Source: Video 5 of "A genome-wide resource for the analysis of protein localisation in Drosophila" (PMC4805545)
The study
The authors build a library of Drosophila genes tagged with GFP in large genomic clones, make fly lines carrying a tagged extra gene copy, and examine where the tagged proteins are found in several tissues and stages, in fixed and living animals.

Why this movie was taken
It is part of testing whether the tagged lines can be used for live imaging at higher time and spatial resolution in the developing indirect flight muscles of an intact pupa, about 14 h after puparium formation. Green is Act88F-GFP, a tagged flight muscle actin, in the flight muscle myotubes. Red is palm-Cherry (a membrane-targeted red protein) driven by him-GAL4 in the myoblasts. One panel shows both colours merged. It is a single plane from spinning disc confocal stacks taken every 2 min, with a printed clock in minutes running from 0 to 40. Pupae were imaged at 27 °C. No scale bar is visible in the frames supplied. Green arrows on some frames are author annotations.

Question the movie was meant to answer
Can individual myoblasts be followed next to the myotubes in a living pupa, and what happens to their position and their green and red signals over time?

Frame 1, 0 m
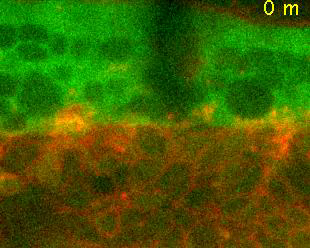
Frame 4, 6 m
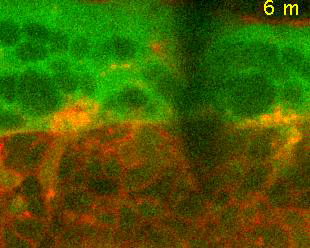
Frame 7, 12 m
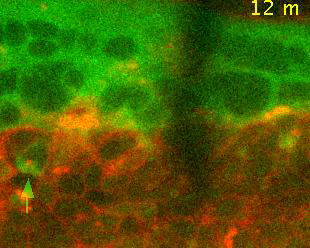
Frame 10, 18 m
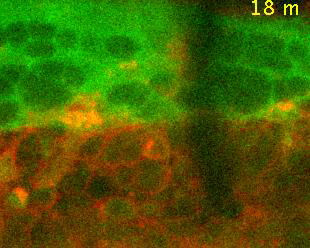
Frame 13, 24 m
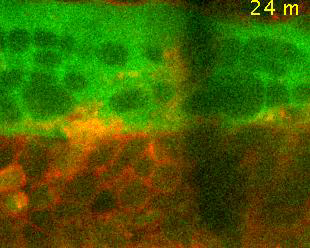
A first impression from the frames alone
Act88F-GFP marks the rear of a fusing myoblast, suggesting an actin cortex that may help push the cell in. Seen: at 8 min the first cell has GFP as a cup around a darker centre, strongest on the side away from the myotube. At 12 min the other cell has a crescent at its far end. Both then shorten toward the myotube while the rear stays GFP-rich. Established: a soluble protein entering through a pore should fill the cytoplasm, and a nucleus near the pore would leave most visible cytoplasm at the rear. Inference: the tagged protein is actin, so incoming monomer may also join the rear cortex, whose contraction could drive absorption. This differs from passive drainage, and the frames cannot separate the two.

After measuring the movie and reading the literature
Green cup in fusing cell is probably cytoplasm
When small muscle precursors merge with a growing fly flight muscle, green muscle actin first shows at their far end in three of three marked cells, probably because shared cell fluid lies behind a nucleus; whether actin also pushes the cell in was not tested.

The first reader made two claims: green first appears as a cup at the far end of fusing myoblasts, and this cup may be an actin cortex that pushes the cell in. The second needs an inert protein, a nuclear marker, myosin and inhibition. None is available here, so the mechanism is untested.

The far-end signal is real in three of three arrowed cells, all in one plane of one pupa. A cup round a clear dark centre is seen in one. In that cell at 8 min the rear measures 137, the sides 126 and 101 and the centre 97, with no cup two minutes earlier. The second cell at 12 min has a crescent of 132, with 85 and 70 in front. The third holds a compact blob, peak 145 to 157, from 8 to 14 min with a dim gap in front.

The likeliest cause is tube cytoplasm mixing into the fused cell, behind a nucleus that excludes much of the green. The first cell's centre is about as dark relative to its rim as nuclei in the tube. In the reader's two cells the corrected rear matches or falls below tube cytoplasm (137 against 160, 145 against 146, 132 against 133). In the first cell the cup becomes a solid fill within one frame, and by 12 min the tip is dimmer than the body, 110 against 122. A dark spot at the tube edge at 10 min fits a nucleus going first.

Several results cut the other way. Adding a rear rim improved the fit by 2.0%, beyond eight null simulations, although a front deficit improved it more, 2.6%, and weak rims were often missed. Without colour correction the first cell's tip at 10 min exceeds the tube box, 151 against 140. The third cell's peak of 157 exceeds the 95th percentile of its nearby tube in the preceding frames, 151 to 153. In the second and third cells no link to the tube is visible, so tilt may matter. Yet the third cell also argues against pushing: its rear stays bright for six minutes without approaching the tube.

The paper's other opened movies cannot test this: tubulin-GFP is present before fusion. The source paper prints these three cells and reports green entry within one interval, without discussing the rear. Nuclear absorption after fusion and incorporation through widening pores are described. What is left is an unremarked pattern in three cells with a probably ordinary cause; slight actin enrichment remains possible.

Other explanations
A. Rear actin cortex that contracts and pushes, about 5%. For: rear brightest in cell 1 frame 5; positive rear-rim term; cell 3's high peak. Against: solid fill next frame, reversal at frame 7 in cell 1, and cell 3 keeps a bright rear for 6 min without approaching the tube. No force or myosin readout.
B. Rear actin enrichment without pushing, about 10%. Same evidence for; cell 3's persistent bright blob fits it at least as well as A. Against: levels mostly match tube cytoplasm.
C. Tilted cells crossing one plane, about 6% as the main cause and likely to contribute in cells 2 and 3, whose link to the tube is out of plane. This could mimic rear position and shortening.
D. Red bleed-through, about 1%: slope only 0.16, cups survive correction, though it affects the frame 6 tip comparison.
E. Arrow or compression artefact: rejected; the signal is separate from the arrows and persists in cell 3 after its arrow disappears.

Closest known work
Nearest: PMC4805545 (opened), same three cells and same GFP entry, pictured but without comment on the rear.
PMC4256407 (opened passages): live embryonic fusion; the myoblast nucleus is absorbed after membrane loss, and actin foci lie at the CONTACT site and disappear before fusion. Same: nucleus absorbed. Differs: embryo, actin at the front.
PMC8834112 (opened passages): review; flight muscle myoblasts are incorporated by expansion of multiple pores; an actomyosin cortex is suggested to give tension for pore formation and expansion. No passage read describes rear contraction.
PMC4546610: search abstract only, Dia at the fusion site.
PMC4602036: not available, not used.
Left as new: only the unremarked rear position of the GFP in three cells, with a probably ordinary cause.

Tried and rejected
My first draft said the rear never exceeds nearby tube cytoplasm; measuring the third cell and the uncorrected frame 6 tip made me narrow this to corrected box means in two cells. BIC for rim v uniform favoured the rim but assumes independent pixels; replaced by rim positions and simulations, which are ambiguous. Dark-spot tracking is clear at frames 5-6 and weak at frame 7, so nuclear passage is inferred. Polar profile: rear 140-150, right 117-131, left 105-116; the front is contaminated by the tube. Seven keyword searches found no rear contraction report; this is weak evidence of absence.

